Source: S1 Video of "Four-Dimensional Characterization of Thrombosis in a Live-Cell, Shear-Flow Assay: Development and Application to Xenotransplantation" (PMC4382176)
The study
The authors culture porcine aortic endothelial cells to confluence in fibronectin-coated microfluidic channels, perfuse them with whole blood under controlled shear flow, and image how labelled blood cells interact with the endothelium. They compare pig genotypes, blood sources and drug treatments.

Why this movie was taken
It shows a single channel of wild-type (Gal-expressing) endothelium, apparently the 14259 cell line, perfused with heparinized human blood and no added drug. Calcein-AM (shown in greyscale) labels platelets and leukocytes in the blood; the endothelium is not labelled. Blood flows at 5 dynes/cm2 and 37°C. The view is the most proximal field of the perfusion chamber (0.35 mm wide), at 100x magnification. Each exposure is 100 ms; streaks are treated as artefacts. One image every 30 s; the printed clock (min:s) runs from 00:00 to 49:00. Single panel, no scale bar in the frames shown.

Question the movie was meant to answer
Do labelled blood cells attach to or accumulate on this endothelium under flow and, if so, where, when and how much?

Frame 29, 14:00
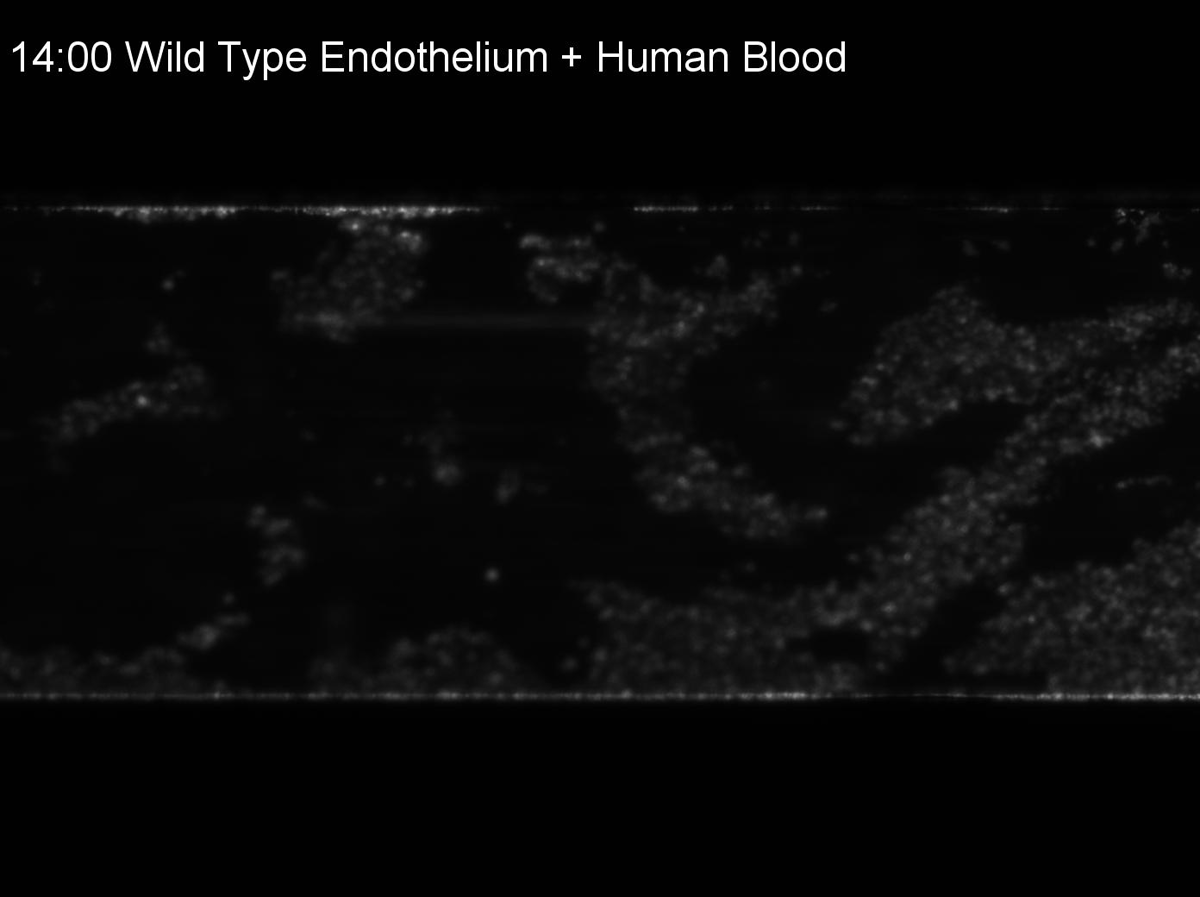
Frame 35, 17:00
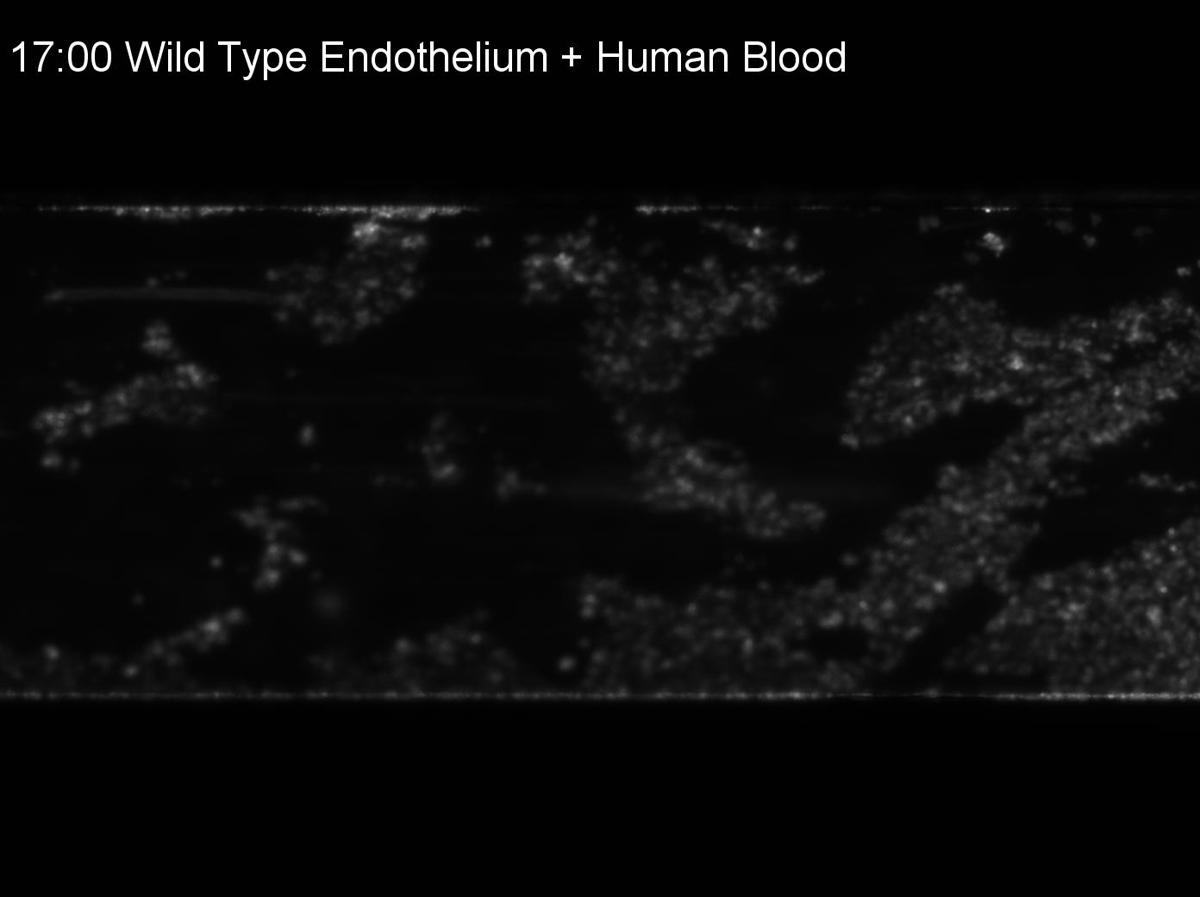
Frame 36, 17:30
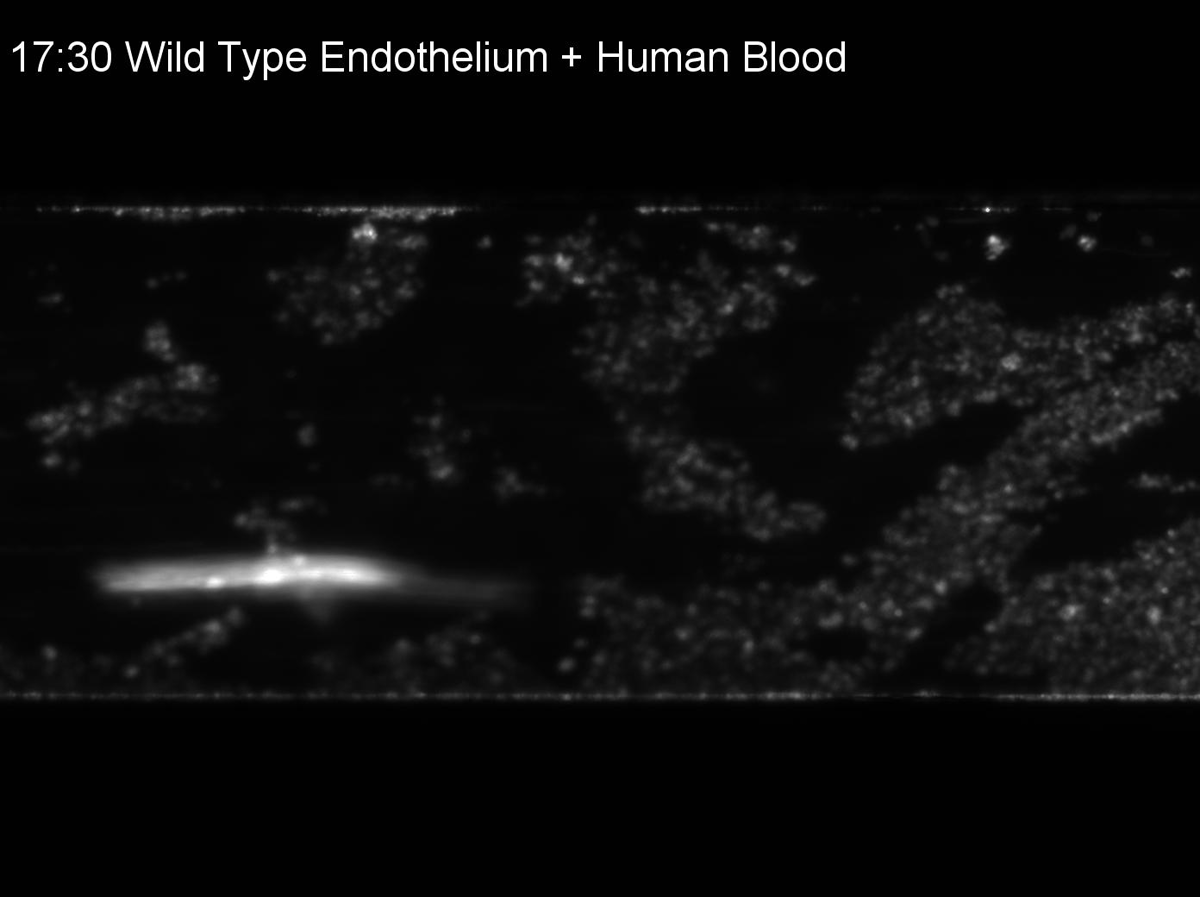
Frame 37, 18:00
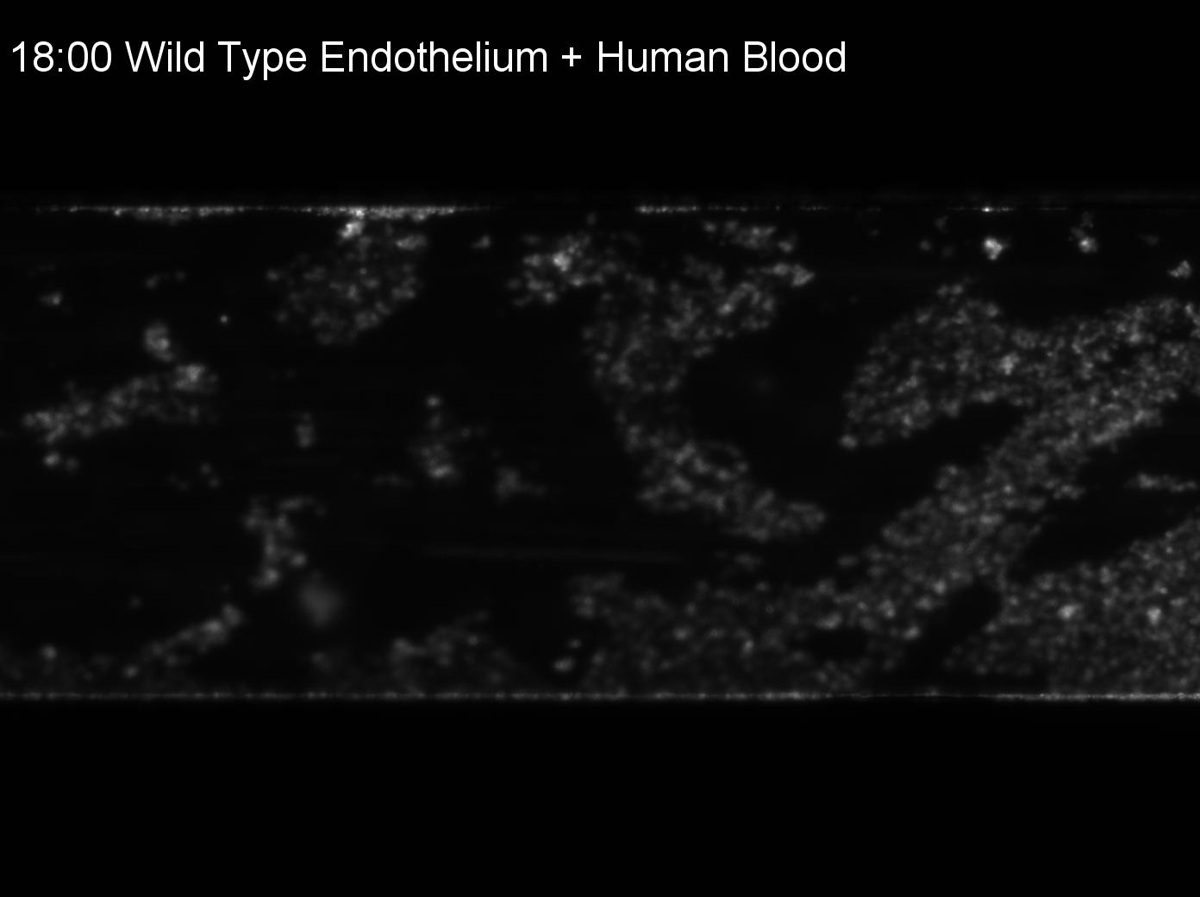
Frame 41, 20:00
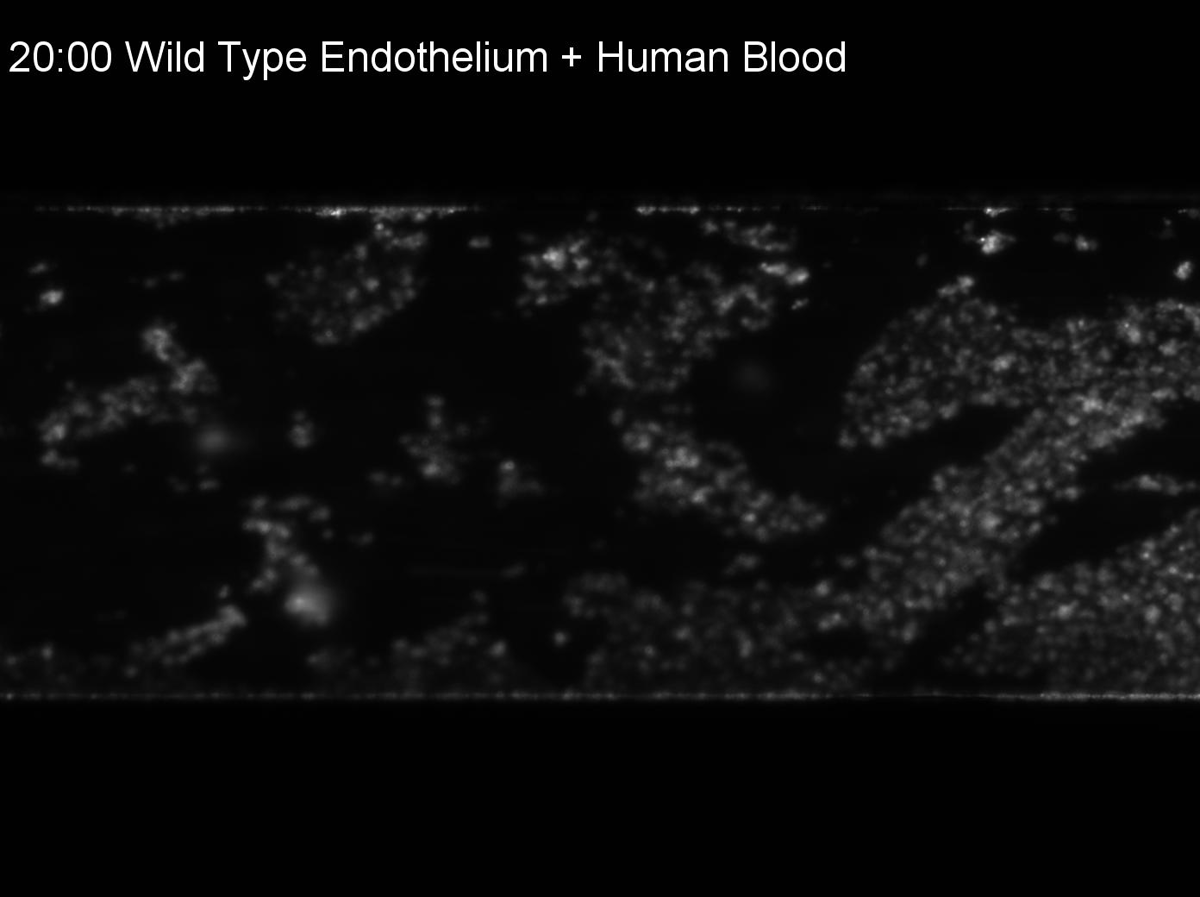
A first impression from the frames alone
Early platelet density does not predict where thrombi grow. Seen: the filled lane and side-wall patch are among the most continuous carpets at 14:00–20:00. Apart from masses encroaching from their edges, much of the lane stays granular and thins until about 36:30. Small, sparse footholds downstream become large saturated masses between 25:00 and 33:30. Inference: primary adhesion and thrombus growth may be controlled separately. Footholds that stand above the surface, or that hold strongly activated platelets or leukocytes, may recruit, while a flat carpet may be weakly activated or may passivate.

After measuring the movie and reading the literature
Early platelet coating poorly predicts where clots start
In one channel of pig vessel cells, how thickly platelets first coated a spot said little about where large clots later began, and 16 of 27 new clot masses appeared within a single 30-second step, as if ready-made clumps had been caught, although no clump was followed into place.

Does the early platelet carpet tell where thrombi will grow? The first reader said no, from a dense lane that stayed granular and sparse footholds that became masses.

The chosen examples are real: the lane was only 30% saturated at 36:30 while two sparse areas were over half covered. But three equally dense carpets were among the first to fill, and over the whole WT field denser tiles saturated slightly earlier, rho -0.15 to -0.26 depending on tile size and window. The lane brightened rather than thinned up to 28:00. A stricter test takes frames 39-41, before any thrombus, and asks what was special at the 27 places where new masses later began. Local density was near chance (percentile 0.58, p 0.065; distance-matched 0.56), as were the brightest spot and the blurred, perhaps raised, signal. GalTKO gave the same for 10 sites. So the title's weak form holds for these two channels: early density is a poor predictor, not an inverse one. The early version of the foothold idea fails too.

Why? How this happens was not observed directly. Three WT masses of 6,000 to 10,400 pixels appeared inside one 30-second step over pixels that had hardly changed for two minutes, while ordinary edges move about 1 pixel per step. Large bodies are also seen in transit. Arrest of clumps formed elsewhere is the simplest reading for these three. Extending it to all sites is less safe. By a loose rule 16 of 27 are sudden, by the strictest 9 of 27; 11 of 27 brighten over minutes; and 15 of 27 lie near an existing mass, where lobes or fragments are possible. Just before onset, ramping sites have a bright spot nearby more often than chance (p 0.008), which suits local recruitment by a late foothold. In GalTKO the sudden masses are small and mostly beside older ones, so that channel does not independently prove capture.

The paper separates adhesion from aggregation for whole channels, removes streaks as presumed embolization and does not compare early and late sites. It reports no significant thrombi in the inflow well, which weighs against large clots coming from there. Adhesion without thrombus growth is known between coated surfaces, and sticking of agonist-made aggregates to endothelium is known. What is left is a within-field test on xenogeneic endothelium and three large one-step arrivals, a new case of known behaviour. Imaging several frames a second with a view of the inlet would show whether clumps arrive; activation markers would test the foothold idea.

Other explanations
1. Raised or activated footholds recruit locally; flat carpet is weakly activated or passive (first reader). For: 11 of 27 ramping sites, several from blurred spots, and bright neighbours just before onset. Against: before any thrombus (frames 39-41) neither brightest spot (percentile 0.53, distance-matched 0.49) nor blurred excess (0.55; 0.52) predicts the 27 sites, and equal carpets fill both first and last. Activation and height untested. About 45% as a substantial contributor, 15% as sole cause.
2. Density does drive thrombus growth but one field is too small to show it. For: weak negative WT rho. Against: GalTKO rho near 0; site test not significant. About 20%.
3. New masses are lobes or fragments of existing ones in view. For: 15 of 27 WT and 8 of 10 GalTKO sites within 60 px of a mass. Against: nothing preceded frame 42, and at frame 44 only 196 px of saturation had vanished against 10,405 px gained. About 30% for small events, under 5% for the three large ones.
4. Flow diversion or shelter around masses sets where growth goes: plausible, untested, about 30% as a contributor.
5. Patches mark monolayer gaps on fibronectin: untested; Methods state 100% confluence.
6. Artefact (clipping, bleaching, halo): may explain wall dimming, cannot explain stable sudden masses; about 5%.

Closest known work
Nearest: PMC4109023 (opened, passages): separate coated surfaces give either extensive adhesion with small aggregates and minimal activation (type II) or large activated aggregates (type III). Same: much adhesion need not give large thrombi. Differs: different coatings, not patches in one endothelial channel; no before-and-after site test.
PMC11187140 (opened, passages): collagen-induced aggregates in whole blood adhere to cultured endothelium under gravity flow. Same: aggregates stick to endothelium. Differs: added agonist, endpoint after washing, no xenograft.
PMC6915557 (opened, passages): aggregate size on endothelium, endpoint at 25 min.
PMC4382176 (source, opened): channel-average dissociation.
PMC3484054, PMC7911484: abstract openings only, not opened.
Left as new: a within-field test that pre-thrombus density is a poor predictor of new thrombus sites on pig endothelium under human blood, and three large one-step arrivals. Seven searches of titles and abstracts showed no paper on capture in this setting; they cannot show that none exists.

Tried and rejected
Strong form 'dense carpet is spared': rejected. Lane thinning to 28:00: rejected. Wall-carpet platelet loss: not separable from bleaching or focus. First GalTKO grid result (rho +0.14): withdrawn, it included rows beyond the wall and late sliding; corrected value is near 0. '89% of founding area is sudden': kept only with its threshold range. Brightest-spot percentile 0.86 (WT) and 0.98 (GalTKO): inflated by nearness to existing masses; distance-matched 0.65 and 0.62 (p 0.11). Flow direction: attached masses shift left late on, so left is probably downstream; not shown directly. The uniform-site p values treat clustered sites as independent.

